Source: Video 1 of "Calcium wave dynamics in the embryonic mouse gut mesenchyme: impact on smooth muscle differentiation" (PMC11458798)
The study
The authors image calcium in the mesenchyme of dissected embryonic mouse guts before and after smooth muscle differentiation, and use drugs to test how calcium activity relates to the formation of the gut muscle layers.

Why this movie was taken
It is part of the basic description, without drugs. Midguts express the calcium sensor GCaMP6f in the mesenchyme (shown in grey, brighter when calcium rises). After a title card, the stages E11.5, E12.5, E14.5 and E14.5+2 (an E14.5 gut cultured for 2 days) are shown at the same scale and frame rate, apparently one after another. Guts were held in agarose at about 36.5 °C and imaged by confocal microscopy, generally at 2 frames per second (some of the study's videos came from a spinning disk microscope). A clock in seconds is printed; whether it restarts for each stage is unsure. Scale bar 50 µm.

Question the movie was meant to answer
Is there calcium activity in the midgut mesenchyme at each stage, and if so, what are its spatial pattern, its timing and any accompanying tissue movement?

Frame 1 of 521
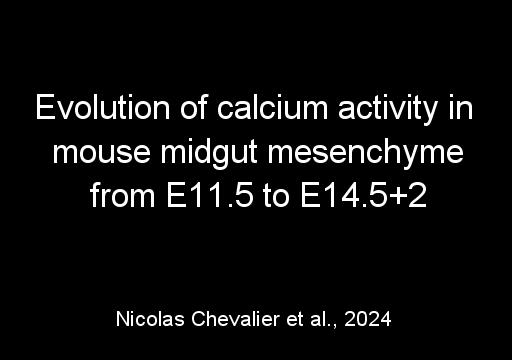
The midgut at these stages is a tube of epithelium wrapped in mesenchyme, the loose tissue whose cells give rise to the gut's smooth muscle. From other work, circumferential actin fibres and the first contractions appear in the mouse jejunum at about E13.5 (PMC8222382), and the longitudinal layer forms outside the circular one between E14 and E17 (PMC6485323). The series should therefore span undifferentiated mesenchyme at E11.5, nascent and then established ring muscle, and, in the gut cultured for two days past E14.5, possibly the start of the second layer, although cultured jejunum has been seen to make only scattered longitudinal cells (PMC6485323).

In differentiated smooth muscle, calcium enters through voltage-gated L-type channels or is released from internal stores. It binds calmodulin and activates myosin light-chain kinase, so the cell shortens. Gap junctions can pass the excitation on, turning single-cell rises into waves. Undifferentiated cells can also raise calcium, for example from stores, but with little contractile machinery they may flash without pulling. GCaMP6f brightens as cytosolic calcium rises, so the comparison to watch is isolated flashes against coordinated waves, and whether the tissue moves with them.

This frame is only the title card, announcing E11.5 to E14.5+2. No tissue is visible, so the calcium state of the mesenchyme is still unknown.

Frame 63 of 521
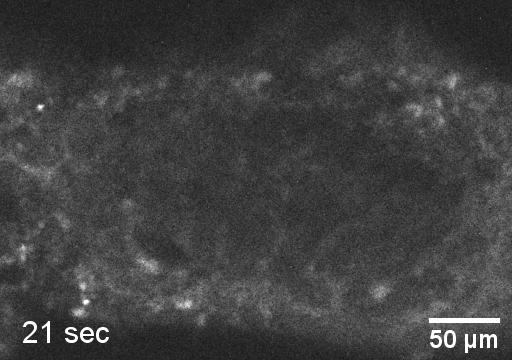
At E11.5 the midgut mesenchyme appears to hold calcium unevenly from cell to cell, with no sign at this instant of a shared wave. GCaMP6f is faint across most of the tube wall, and stands out in scattered spots roughly 10–15 µm across, about the size of one cell or a few neighbours. They lie mainly in the flanks of the tube. The dim core is probably the epithelium, which should lack the mesenchymal sensor.

This patchiness fits undifferentiated cells that raise calcium independently, perhaps by release from stores, before gap-junction coupling and voltage-gated channels are strong enough to recruit the whole wall. But this is the first view of tissue, so a bright cell could be in mid-flash or simply express more sensor. The smallest, sharpest points, only a few micrometres wide, may be dying cells or fragments with lasting high signal. Whether spots switch on and off, and whether the wall moves, cannot yet be judged.

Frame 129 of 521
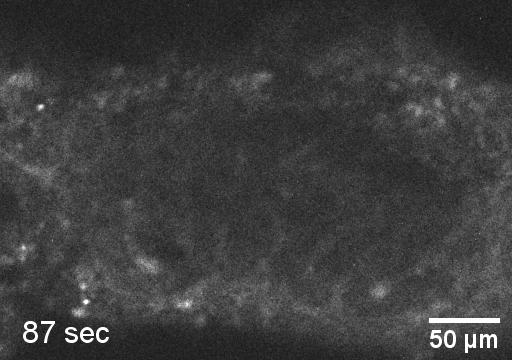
Individual E11.5 mesenchymal cells fire briefly and independently over these 66 seconds, while the wall as a whole stays quiet. Small groups of pixels about the size of one cell brighten and fade within roughly 2–5 s at many separate places: an elongated cell in one flank at about 31 s, others near 28, 38 and 46 s, and two cells near 55 s, one in the flank and one over the dim core. The flank cell fired for about 3 s, the other for about 7 s. None recruits its neighbours and no wave of GCaMP6f signal crosses the wall. This supports independent firing, probably by release from stores, although the sensor cannot tell stores from entry.

Most of the bright spots seen at the start do hold steady, so they more likely reflect unequal sensor expression, cell packing or sustained calcium, and the tiniest persistent points still fit dying cells or debris. The slight overall dimming, confined to the first several seconds, is probably bleaching rather than a fall in calcium.

The wall holds its position to within about a micrometre, with no constriction, as expected if these cells have not yet built the contractile apparatus and excitable coupling of smooth muscle.

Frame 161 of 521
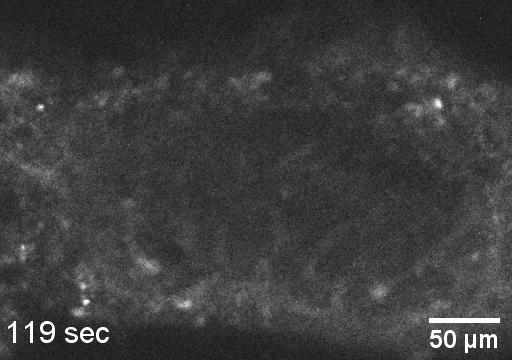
Solitary calcium rises continue in the E11.5 wall, and one mesenchymal cell now fires more strongly than any before. Within a cluster near the edge of the tube, a spot about 6–8 µm across, roughly one cell body, climbs from 111 s to a plateau by about 114 s and is still high at 119 s. Its neighbours stay at their previous level, so the rise has not spread visibly. In the opposite flank a second, fainter cell rises slowly from about 108 s and is still climbing at 119 s, and a cell at the tube's edge had a weaker rise at about 89–95 s.

The rises thus come in different forms, from flashes of a few seconds to slow climbs and plateaus. A plateau of at least 5 s would suit release from stores, perhaps with calcium entry, though the sensor cannot tell the source. The lack of spread suggests weak coupling or unexcitable neighbours. The wall does not move, so these signals drive no visible contraction.

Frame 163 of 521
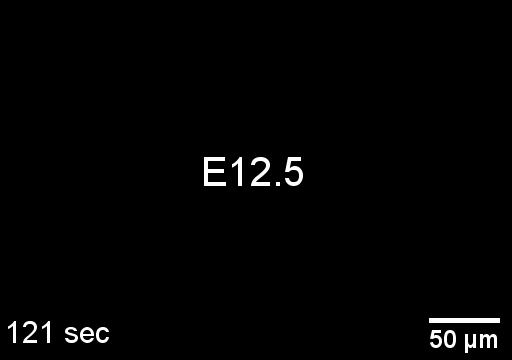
The E11.5 mesenchyme leaves the record with its brightest cell still lit at 119 s, so the fall of that calcium rise was never seen and 5 s is only a lower bound on its duration. Over the whole stretch this gut showed a mostly steady background with scattered solitary rises, no wave and no contraction.

The present frame is only the E12.5 title card, and no tissue is visible. The clock runs on through the change, so it does not mark time from the start of the E12.5 recording.

E12.5 sits at the threshold of circular muscle differentiation. If cells are already gaining voltage-gated channels and gap junctions, rises should become more frequent or spread to neighbours, and with enough actomyosin they should move the wall. If flashes multiply but stay solitary and the wall stays still, calcium activity would precede working muscle. A different gut is probably shown, so baseline brightness cannot be compared directly.

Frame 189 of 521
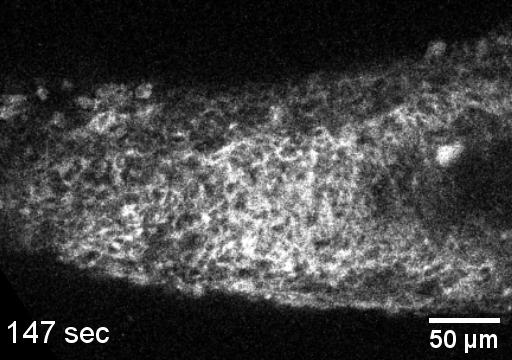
By E12.5 the mesenchyme can raise calcium collectively. The wall is at rest through 145 s; by 146 s GCaMP6f already fills a nearly continuous network over some 300 µm of wall, and by 147 s it peaks, strongest in a central stretch about 100 µm long. The dark holes in the network are probably nuclei, from which the sensor is largely excluded. Already bright cells at the margin change little, so this is not simply a brighter image.

Recruiting so many neighbours within about 2 s contrasts with the solitary E11.5 rises. It suggests excitable, coupled cells, probably through gap junctions, with calcium entering by voltage-gated channels as nascent circular muscle forms. At 146 s the tapered end of the wall is already near 90% of its peak while the wider end around the dark core is nearer 70%, so the rise probably enters from the tapered end as a very fast wave. A slower rise in the far cells, or the way the image is scanned, could also give so short a lag.

The gut's outline and the marginal cells stay put, so coordinated calcium has not yet produced a constriction.

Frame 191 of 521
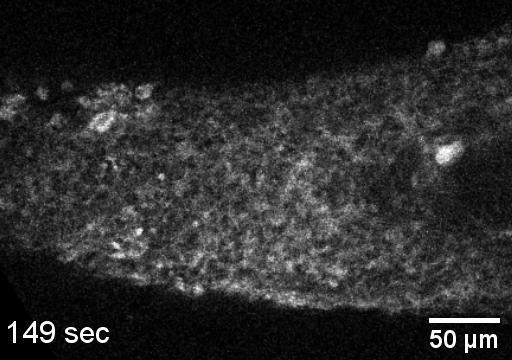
The E12.5 mesenchyme now clears its shared calcium rise almost as quickly as it built it. GCaMP6f has lost nearly half its rise by 148 s and about three quarters by 149 s, throughout the network, leaving a diffuse remnant that is still falling. Individual bright cells at the margins and in the flank hold their signal, which rules out simple dimming of the image and suggests that they were not part of the event.

Such a quick fall fits brief excitation, with calcium entry closing and pumps returning calcium to stores or out of the cell. The whole visible wall declines together with no trailing edge. That does not exclude a wave, because a front crossing the view in under a second would leave only a slight lag in so gradual a decline.

The outline and the steady cells keep their places as calcium falls, so no delayed contraction is visible yet. Coordinated signalling probably precedes effective force here.

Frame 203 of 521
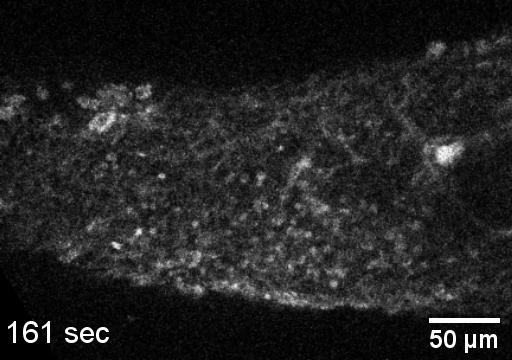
The E12.5 mesenchyme finishes clearing its shared calcium rise and then rests. The diffuse GCaMP6f network still visible at 149 s shrinks to about a tenth of the peak rise by 150 s and is gone by 152–153 s, and the wall stays low through 161 s. The whole event therefore lasted about 7–8 s. The slow tail could reflect slower calcium removal, the sensor's own decay, or both.

About 10 s of quiet with no second collective rise suggests discrete episodes rather than continuous activity. Cells may be refractory or simply waiting for another trigger, and one event cannot give a rhythm.

With the shared signal gone, small spots and branched or elongated cells stand out, including processes beside the brightest cell. They hold steady, so they probably differ in sensor level or resting calcium. The wall keeps its outline and its inner texture does not shift, so even delayed shortening is not evident after this event.

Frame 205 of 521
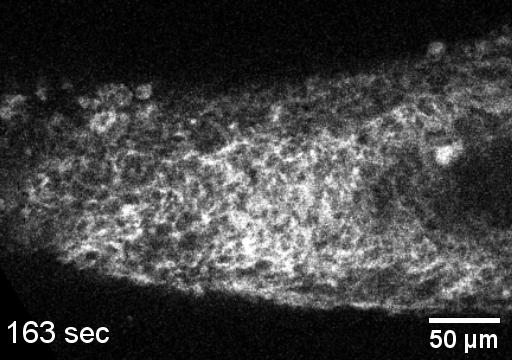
The E12.5 mesenchyme fires collectively again, so the earlier rise was not a one-off. At 161 s the wall is still at rest; by 162 s GCaMP6f already fills a network over most of it, and by 163 s it is stronger still. The two onsets are 16 s apart, which shows the tissue recovers within that time, though two events do not establish a rhythm.

Recruitment is not quite simultaneous, and its order repeats. At 162 s the tapered end has reached about 85% of its peak, the central stretch about 75%, and the wider end beside the dark core, probably epithelium, only about 55%; all are at full strength a second later. This strengthens the case for a fast wave entering from the tapered end, although slower rises in the far cells would look similar. Such speed favours electrical spread through gap junctions over slow diffusion of a messenger. The central stretch is again the brightest, but it does not lead; its cells may be more responsive, or the optical section may graze more mesenchyme there.

The marginal cells and outline stay in place, so no contraction accompanies this upstroke.

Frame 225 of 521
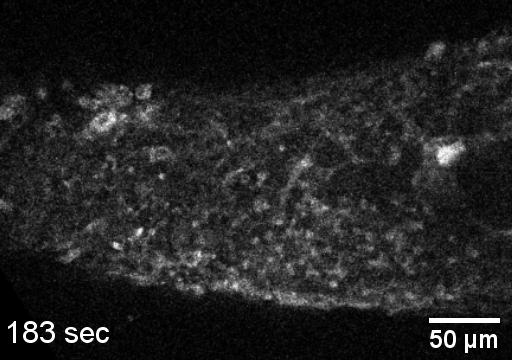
The E12.5 mesenchyme ends its second collective rise quickly and then stays at rest, while one cell fires alone. Between 163 and 166 s GCaMP6f falls across the whole wall to a faint haze, and no third shared rise appears through 183 s. A repeat after another 16–18 s was due at about 179–181 s, yet the wall is quiet at 180 s, so the earlier spacing is not a strict rhythm. Triggering is probably irregular at this stage.

The solitary cell lies in one flank, below the cluster of steadily bright cells. Its rim of cytoplasm, about 10 by 16 µm around a dark nucleus, lights up between 166 and 170 s, stays bright through 176 s and fades by 180–183 s. This roughly 10 s rise outlasts the bright phase of the shared event and recruits no neighbours. Store release in an uncoupled cell, perhaps of another type, would fit, though a refractory wall is also possible. The outline holds still, so no delayed contraction follows.

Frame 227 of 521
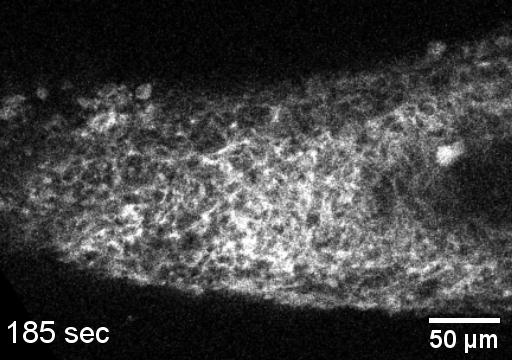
The E12.5 mesenchyme fires together a third time. The wall is still at rest at 183 s; by 184 s GCaMP6f fills the central network, and by 185 s it is stronger and wider. This onset comes 22 s after the second, compared with 16 s between the first two. A loose pacemaker or a variable recovery time would fit this as well as irregular triggering, though two intervals cannot settle it.

The order of recruitment repeats. At 184 s the tapered end is at about 80% of its peak and the wider end beside the dark core at under half, and both are full by 185 s. This favours a fast spread through coupled cells from a recurring site beyond the tapered end of the view, though slower rises in the far wall remain possible.

One elongated cell or process, about 30 µm long, lights up with its neighbours, whereas the brightest marginal cells again stay apart from the event. Small landmarks along the wall hold their places, so the upstroke still produces no visible shortening.

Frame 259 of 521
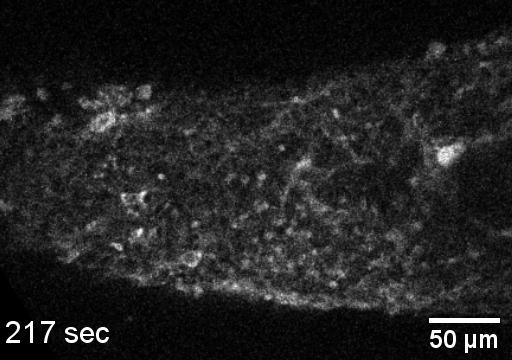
The E12.5 mesenchyme clears its third shared rise, fires a fourth time at full strength and returns to rest. The wall is quiet by 193 s and still quiet at 198 s. At 199 s GCaMP6f has risen only at the tapered end, to about half its peak, and fades smoothly to nothing toward the wider end; at 200 s the whole network is at its maximum, nearly as bright as in the third event. This is the clearest view yet of a front: calcium enters at the tapered end and crosses the remaining 300 µm or so within about a second, which favours spread through coupled cells. The rise is nearly back to baseline by 206 s. Its onset falls 15 s after the third, which supports a loose pacemaker or a variable recovery time over random triggering. The wall then rests through 217 s, so the next interval is at least 18 s.

Single cells also fire while the wall rests. One at the outer margin is bright at about 191–198 s and fades afterwards, and a cell or pair in the flank, with bright rims around dark nuclei, lights up from about 213 s. Neither recruits its neighbours, so some cells probably have their own calcium source, such as stores. The wall does not shift after the rise, so no contraction is evident.

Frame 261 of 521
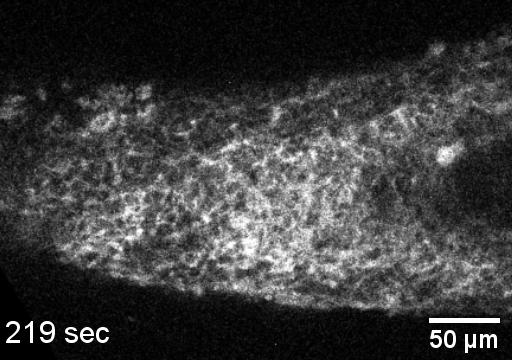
The E12.5 mesenchyme fires together a fifth time, nearly as strongly as before. The wall is at rest at 217 s; GCaMP6f fills most of the network by 218 s and reaches its peak at 219 s. This onset comes 19 s after the fourth, and the four intervals, 16, 22, 15 and 19 s, average 18 s, strengthening the case for a loose pacemaker or variable recovery. The sustained strength of the five rises argues against steady run-down.

The tapered end leads again, at about 90% of its peak by 218 s, while the wall beside the dark core is nearer 70% and catches up by 219 s. This fits fast spread through coupled cells from a site beyond the tapered end, although no starting point lies in view.

The flank cell pair was already bright just before this event, so I cannot exclude that it took part in triggering it, though earlier solitary firing did not promptly trigger a shared rise. The outline and steady marginal cells hold their places, so the upstroke again brings no visible contraction.

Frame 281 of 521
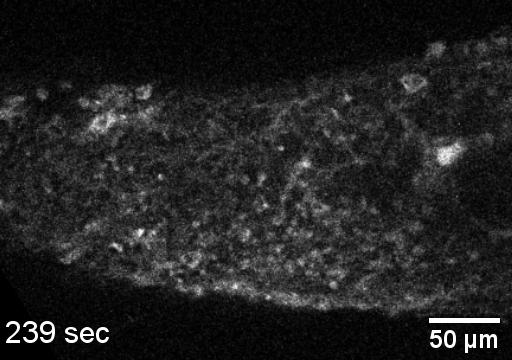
The E12.5 mesenchyme shuts down its fifth shared rise by 222 s and then rests through 239 s, with no sixth rise in these views. The pause since the last onset is now at least 21 s. That is beyond the roughly 18 s average but about equal to the longest interval so far, so it still fits a loose pacemaker with variable recovery.

Single cells keep signalling during this silence. In the upper flank, a cell about 12 by 17 µm, with a bright rim around a dark nucleus, switches on between 226 and 229 s and is still brightening at 239 s. Another, beside steady bright spots in the opposite flank, lights up around 229–232 s and fades by 239 s. Neither recruits the wall, which weakens the idea that solitary firing triggers shared rises and suggests a separate, slower source such as stores.

Branched and elongated cells hold their signal and position, so the tissue shows no delayed contraction.

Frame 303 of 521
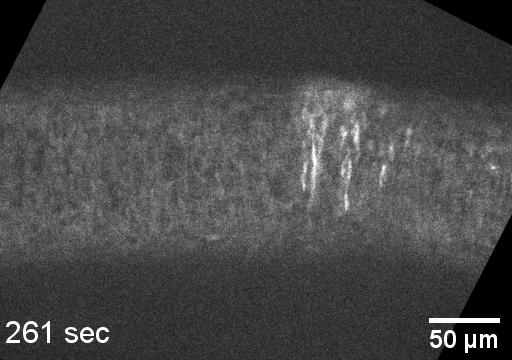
By E14.5 the mesenchyme contains elongated cells lying around the gut's circumference, the arrangement expected of circular smooth muscle. GCaMP6f picks out slender strands, only about 2–4 µm wide and often 20–40 µm long, perpendicular to the tube's axis. Fainter parallel streaks elsewhere suggest that many quieter cells share this alignment. At E12.5 the responding cells formed a mesh around dark nuclei with no such common orientation.

High calcium is confined here to a band about 60–80 µm along the gut, while the rest of the wall stays low. The band reaches one edge of the tube but fades before the other. Within a second its abrupt border creeps forward by about 5 µm while the sparse cells on its other side go dark over some 15 µm, so the border is probably the front of a slow wave and the sparse side its tail, although two successive views are too few to be sure. Contraction cannot be judged yet.

The E12.5 record ended about 21 s after its fifth shared rise without a sixth, an interval still within the range seen there, so its loose rhythm rests on five events only.

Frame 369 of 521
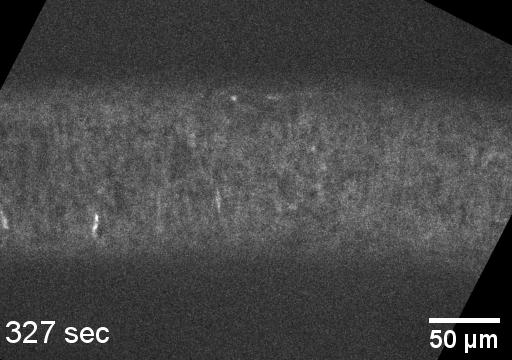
By E14.5 calcium moves along the muscle layer as slow travelling bands of circumferential cells, not the wall-wide flash of E12.5. The band seen at 261 s shrinks almost to nothing by 264–265 s, then revives as a full ring and travels on to leave the view at about 280 s, mostly at 10–20 µm/s. A second ring enters behind it at 274 s, slows and dies out by 280 s. A third arises near the opposite end at about 286 s and runs the other way until 300 s, at about 12–14 µm/s, and as it fades a fourth enters against it and dies by 310 s. Waves thus run in both directions, and two of them fail near the same stretch of wall, perhaps because neighbouring cells are still refractory or too few reach threshold. Between waves, and from 311 s on, the wall is mostly quiet apart from single cells.

The unit recruited resembles a ring, probably coupled around the circumference by gap junctions. Compact, unaligned patches behave differently: one, about 30 µm across, lights at 266–268 s as a ring forms beside it but stays bright to about 280 s, and another flickers from 286 to 317 s, suggesting a slower local source.

The tube also narrows slightly behind the bands, by about 4–5 µm of its roughly 145 µm width some 2–5 s after calcium peaks, so these ring cells probably already shorten weakly.

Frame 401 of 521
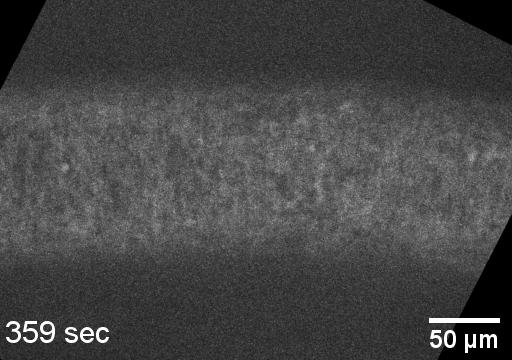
At E14.5 another calcium wave travels along the gut, weakens and dies out. The wall is quiet until 335 s. By 338 s a full-circumference band about 80 µm long occupies one end of the view. The active band then advances along the tube through 340, 344 and 350 s while the wall behind it darkens. Its front moves at roughly 10–14 µm/s, pauses at about 345–346 s, and resumes in a smaller group of cells ahead.

The recruited ring shrinks to a tilted strip, then part of the circumference, then a few cells, and is gone by about 355 s. Excitation probably fails as too few coupled neighbours reach threshold. The pace is far slower than E12.5 recruitment, perhaps because coupling along the gut is weaker than around it, or cells respond with a delay.

An elongated cell well ahead of the front fires from about 341 s and fades by 349 s, so solitary activity persists. No deep constriction accompanies the band, but the wall behind it again narrows by a few micrometres and then recovers, as it did after the earlier waves, which fits weak shortening of the ring cells.

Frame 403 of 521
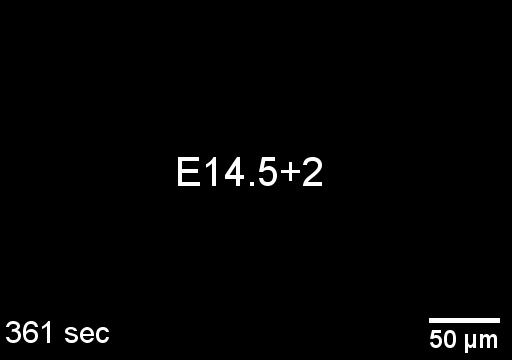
The E14.5 muscle leaves the record at rest. At 359 s the wall shows only faint circumferential streaks and a few steady small spots. Waves had entered from the same end at about 274, 300 and 336 s, so the repeat interval there was roughly 25–35 s, though so few events do not prove a rhythm. At that stage calcium moved through rings of circular cells with a narrowing of only a few micrometres and no deep constriction.

The current frame is only the E14.5+2 title card, with no tissue visible. The clock runs on, so 361 s does not time the new recording.

Two days in culture should bring the gut to roughly the age when, in other work, longitudinal muscle forms outside the circular layer, though E14 jejunum cultured for three days made only scattered cells there (PMC6485323). If that layer is active, calcium should light up elongated cells lying along the gut's axis, and may spread lengthwise faster than the earlier 10–20 µm/s. More mature contractile machinery should make the wall narrow more deeply just after calcium rises. Transverse bands alone would mean circular muscle still dominates.

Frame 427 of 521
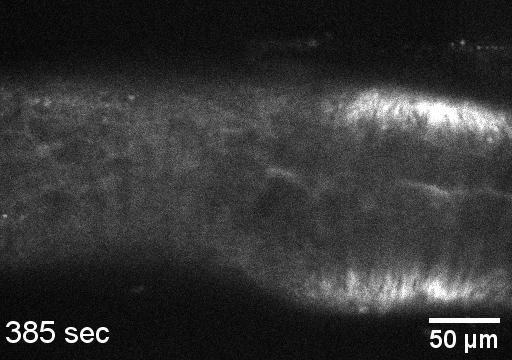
By E14.5+2 the circular muscle fires in strong rings that push the gut's inner tissue along. When the recording opens at 380 s the wall is dim, but the tube is still widening, from about 120–130 to 140–165 µm in its middle by 384 s, and internal strands slide back at the same time, so it is probably relaxing from a contraction just before. At 384 s GCaMP6f lights both walls at the wider end, and by 385 s the front has advanced about 95 µm along the tube. Fine striations across the tube's axis show circular muscle firing as a ring, cut here along its two sides. The dim core is probably epithelium.

An internal strand ahead of the ring, which at 384 s lay almost at its resting place, is displaced a further 15 µm or so away from it by 385 s, and the tube begins to narrow where calcium rose first. This fits calcium-driven shortening that displaces luminal contents or neighbouring tissue, now far more obvious than the slight narrowing at E14.5, though the order of calcium and force is not yet clear from so few views. No axis-aligned muscle layer is evident, so longitudinal activity remains unsupported.

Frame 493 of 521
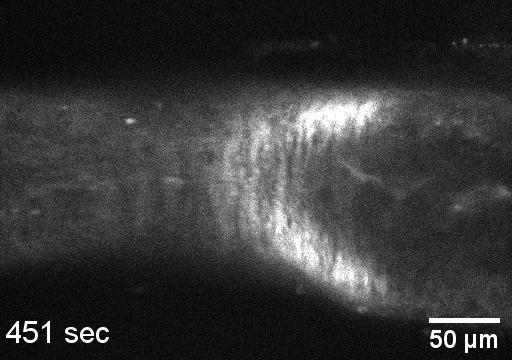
The E14.5+2 gut is swept again and again by calcium waves in rings of circular muscle, each followed by a squeeze. The first wave crosses the view by 388 s and a second follows the same way at 389–392 s, from the wider toward the narrower end. Weak rings then flare at the wider margin at 393, 404 and 430 s but go no farther. From 409 s the direction reverses: full waves start from the narrower end at about 409, 416, 433, 441 and 449 s and run toward the wider end. They cross at roughly 60–100 µm/s, several times faster than at E14.5, and the first two may be faster still. Intervals are mostly 5–9 s, with two pauses of 16–18 s, so initiation is not a strict rhythm and its site can switch ends.

Force is genuine and follows calcium. At each place the tube narrows from about 145 to 120 µm, reaching its minimum 1–2 s after GCaMP6f peaks, when calcium is already low, and widens again over several seconds. An internal strand, probably in the inner wall, is pushed ahead of each ring, by 20–35 µm in the wave's direction, then recoils past its resting place and returns. This reversal with wave direction argues that myosin-driven shortening pushes inner tissue or contents along, rather than a pull from elsewhere.

Faint axis-parallel streaks do not establish longitudinal muscle activity; circular muscle still dominates.

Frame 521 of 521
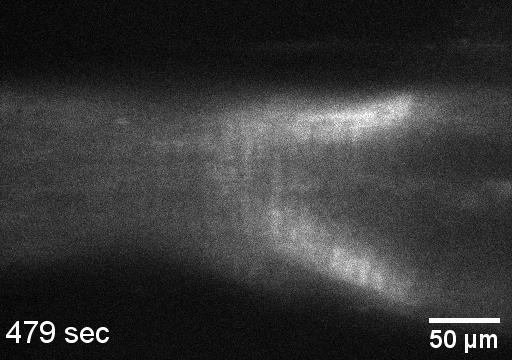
The E14.5+2 circular muscle keeps launching waves from the narrower end. The wave lit at 451 s leaves by 453 s, and others start at about 454, 461 and 467 s, with a fourth under way at 476–479 s. The intervals are about 5–9 s, which hints at a pacemaker beyond the view with variable recovery. Each ring runs toward the wider stretch at roughly 60–100 µm/s; those starting at 461 and 467 s fade before reaching the far end, so conduction can fail even in this more mature muscle.

The gut is pinched most just behind the calcium band, where GCaMP6f is already low: the neck narrows by some 20–25 µm, deepest 1–2 s after calcium peaks. That fits force lagging and outlasting the calcium rise, as expected if myosin phosphorylation builds and decays more slowly. The neck relaxes and the inner strand moves back between waves, although when waves come every 5–8 s it hardly reaches its resting width before the next one. The last view is blurred even outside the gut, so its fine pattern is unreliable.

Across the series, signalling went from solitary rises to near-simultaneous wall-wide flashes, slow travelling bands with slight narrowing, then fast waves with clear contractions; longitudinal muscle activity was never evident.

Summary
The midgut is a tube of epithelium wrapped in mesenchyme, part of which becomes smooth muscle. GCaMP6f reports calcium, the usual trigger for myosin-driven shortening. At E11.5 scattered single cells rose on their own, mostly for a few seconds, against a steady background, and the wall stayed still. At E12.5 a mesh of cells rose together at about 146, 162, 184, 199 and 218 s; the tapered end led and the whole 350 µm or so followed within about a second, without contraction, while a few cells fired alone for longer. By E14.5 the active cells were elongated and circumferential, as expected of circular muscle. They fired in rings that travelled slowly, mostly at 10–20 µm/s, in both directions, often dying out, and the tube narrowed by a few micrometres behind them. At E14.5+2, rings swept the gut at roughly 60–100 µm/s, first one way and then the other, and the tube narrowed from about 145 to 120 µm just behind each one. Calcium signalling thus became collective, then ring-organised, then strongly contractile. Gap junctions and L-type channels probably underlie the collective rises: they were not tested here, but in the study's companion E12.5 movies collective rises dwindled and stopped under nifedipine, and did so under enoxolone after an initial burst.

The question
Yes, calcium activity occurs at every stage. Spatial pattern: solitary cells at E11.5 (frames 69–161), a broad network at E12.5 (frames 189, 205, 227, 242, 261), travelling circumferential bands at E14.5 (frames 303–395) and fast rings at E14.5+2 (frames 426–521). Timing: E12.5 events recur every 15–22 s; E14.5 waves enter from one end every 25–35 s, with another arising at the opposite end; E14.5+2 waves recur mostly every 5–10 s, with pauses of 16–18 s. Movement: none beyond about a micrometre at E11.5 and E12.5, slight narrowing of 4–5 µm some 2–5 s after calcium at E14.5, and clear squeezing 1–2 s after calcium at E14.5+2, with an inner strand pushed ahead of each ring. One gut per stage appears to be shown, so typical behaviour and rhythm are not established.

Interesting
Solitary firing may be a separate calcium system. It is present at E11.5 before any collective rise, and at E12.5 flank cells stayed lit for about 10 s or more without recruiting the wall. In the companion nifedipine movie isolated cells could still light up when collective rises had shrunk to small local ones. Confidence is moderate that they are distinct, low on mechanism. Cell-type markers, plus store depletion, would test this.

Spread along the gut changes with stage: very fast at E12.5, slow and prone to failure at E14.5, faster again at E14.5+2. Coupling may first become stronger around the tube than along it, and lengthwise coupling or excitability may then mature. Confidence is low, since different guts are compared and so short an E12.5 lag could partly reflect slower rises in far cells or image scanning. Faster imaging and gap-junction block at each stage would help.

Force lags and outlasts calcium at E14.5+2. At every place measured the tube was narrowest 1–2 s after GCaMP6f peaked, when it was already low. This could reflect slow myosin phosphorylation and relaxation. Confidence is moderate to high for the lag, low for the cause; myosin inhibition with simultaneous calcium and diameter traces would test it.

